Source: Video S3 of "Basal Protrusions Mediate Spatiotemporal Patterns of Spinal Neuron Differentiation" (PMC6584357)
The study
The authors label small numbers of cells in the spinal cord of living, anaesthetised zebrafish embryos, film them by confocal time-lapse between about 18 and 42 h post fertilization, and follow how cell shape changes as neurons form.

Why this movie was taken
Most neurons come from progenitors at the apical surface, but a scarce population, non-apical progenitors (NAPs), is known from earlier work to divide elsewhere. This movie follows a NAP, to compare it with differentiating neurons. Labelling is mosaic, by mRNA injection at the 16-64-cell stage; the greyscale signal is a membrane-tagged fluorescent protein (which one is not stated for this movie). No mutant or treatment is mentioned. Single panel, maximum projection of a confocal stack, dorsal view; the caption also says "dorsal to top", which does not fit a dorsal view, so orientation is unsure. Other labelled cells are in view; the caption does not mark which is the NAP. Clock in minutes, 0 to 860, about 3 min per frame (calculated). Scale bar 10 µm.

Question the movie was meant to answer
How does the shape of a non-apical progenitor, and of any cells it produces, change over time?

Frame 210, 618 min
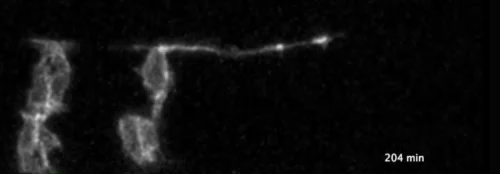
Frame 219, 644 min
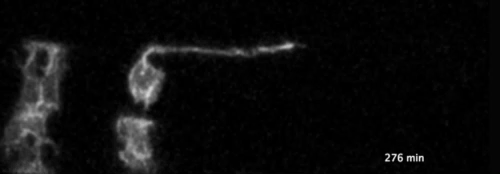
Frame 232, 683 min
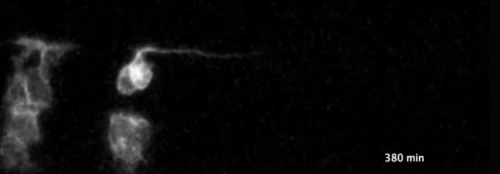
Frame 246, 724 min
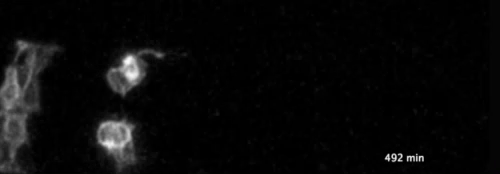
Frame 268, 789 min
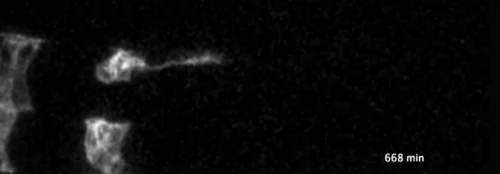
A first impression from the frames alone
The long basal arm survives mitosis as a thread, appears to pass to one daughter, and is then resorbed. The arm loses its bright tip and thins as the soma rounds (356-364 min), yet a thread of roughly 35 µm is still present after division (380-388 min). It seems continuous with only the brighter, more basal daughter, and shrinks to stubs by 548 min. Apical progenitors are known to keep, and sometimes split, their basal process in mitosis. Here the retained structure is a lengthwise arm that seems to be inherited unequally and not reused as the axon. Unequal inheritance might bias brightness, signalling or axon timing between sisters. Overlap in the projection keeps ownership uncertain.

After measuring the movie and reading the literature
Long arm outlasts division, likely kept by one daughter
One spinal progenitor in a living zebrafish embryo divided while still holding a thin arm over 30 µm long, and for about two hours afterwards the shrinking arm appeared, in a flat projection, to hang from only one of its two daughter cells.

The decisive test, tracing the arm to each daughter in 3D, cannot be run on this projection, and the 2D path test I tried was inconclusive. What follows concerns one division of one cell.

Spinal neurons in zebrafish briefly grow long arms along the basal surface and withdraw them before making an axon. Non-apical progenitors grow the same arms and still divide. Here the right-hand arm was 53 µm long at 236 min and 40 µm at 340 min. It remained 36-37 µm through rounding and cleavage (356-372 min) and was about 29 µm at 380 min. Its nearby signal fell by more than half in one 8-min frame at rounding, but the cell body gained only about a quarter of that, so direct flow into the soma is a guess. After division the near part re-brightened into a bulb until 420 min while the far thread faded, a stage the first reader missed. By 500-540 min a 5-7 µm stub remained, and an axon appeared from a different site from 556 min. Retention and later resorption are seen and are not frame artefacts.

Ownership is inferred. In 14 of 14 frames from 388 to 492 min the neck meets the upper-right daughter's side and no link to the other is visible. In the path test 20 of 23 frames favour that daughter, 1 ties and 2 go the other way, but blur and the test's design limit its value. In late frames the root is unclear. A dividing apical progenitor in the same movie has two basal processes, one per daughter, so sharing can be seen when processes lie side by side. I give sole ownership 0.7.

Whether the arm makes its owner brighter is untested. The difference is present at cleavage (1.33), rises as arm signal falls between 420 and 460 min, drops at 556-588 min when the mask probably takes in the axon, and reads 1.85 at 596 min. Overlap in depth suffices. Effects on signalling or axon timing are also untested.

The source paper reports the main event: arms persist into mitosis in 4 of 7 such cells, and this cell is Figure 3A, plotted in 3B. Its video caption, "almost completely retracted" at 372 min, disagrees with its own graph and the pixels. One-daughter inheritance is well known in radial glia, and in human basal radial glia it does not predict fate. What is left is small: one case in which a transient lengthwise arm, between two neuron-fated sisters, probably goes to one. An eccentric attachment and an oblique cleavage would be enough. The original z-stacks could settle it.

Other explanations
1. Arm shared, or owned by the lower-left daughter passing over or under its sister: about 0.27. No link is seen, but blur could hide one. In the same movie 1 of 1 examined apical progenitor division shows two basal processes, one per daughter, so side-by-side sharing can be seen here; stacked sharing might not be.

2. Thread belongs to another cell: below 0.03; its root is continuous with the NAP before rounding.

3. Inherited arm makes one daughter brighter: untested, about 0.25. Against: the ratio is already 1.33-1.5 at 380-396 min while the thread persists. For: it goes from 1.55 to 1.83 as arm signal falls from 420 to 460 min. Overlap in depth also explains it.

4. Arm reused as the axon: below 0.1; the axon bulge lies below the old stub at 556-588 min. A faint stub remnant may still be present as the bulge appears.

5. Ownership sets axon order: untested; the first axon could not be assigned.

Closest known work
Nearest: PMC6584357 (source, opened): same cell, same retention and later resorption; ownership not stated. Left as new: only that, in this 1 cell, the arm appears to stay with one daughter.

PMC11098750 Coquand 2024 (opened, passages): human basal radial glia divide with a basal process that one daughter inherits; no correlation with fate in 79 organoid and 82 fetal asymmetric divisions; Notch asymmetry independent of it. Same kind of event; differs in a radial fibre and self-renewing progenitor.
PMC6710321 (opened, passages; review): basal process passes to one daughter in apical radial glia, the other can regrow it.
PMC5356445 McIntosh 2017 (opened, passages): 7 live spinal NAPs, two neurons each; arm inheritance not mentioned in the passages returned; its figures could not be viewed here.
PMC7619237 (opened, passages): protrusive endothelial and neural crest cells keep processes through mitosis and divide unequally; the NAP here does round up.
PMC2599871 Kosodo 2008 (not opened; only a reference in PMC5249142): basal process split before anaphase.

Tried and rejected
Path test for ownership: inconclusive and biased. Using the brightness fall at 556-588 min as evidence against arm inheritance: withdrawn, since the mask probably takes in the axon and the ratio is 1.85 at 596 min. Assigning the first axon: cells overlap. Repeat in Video S5: neighbouring processes overlie the NAP. Searches for neurites kept through neuronal-precursor mitosis and for retinal precursors gave no closer case.

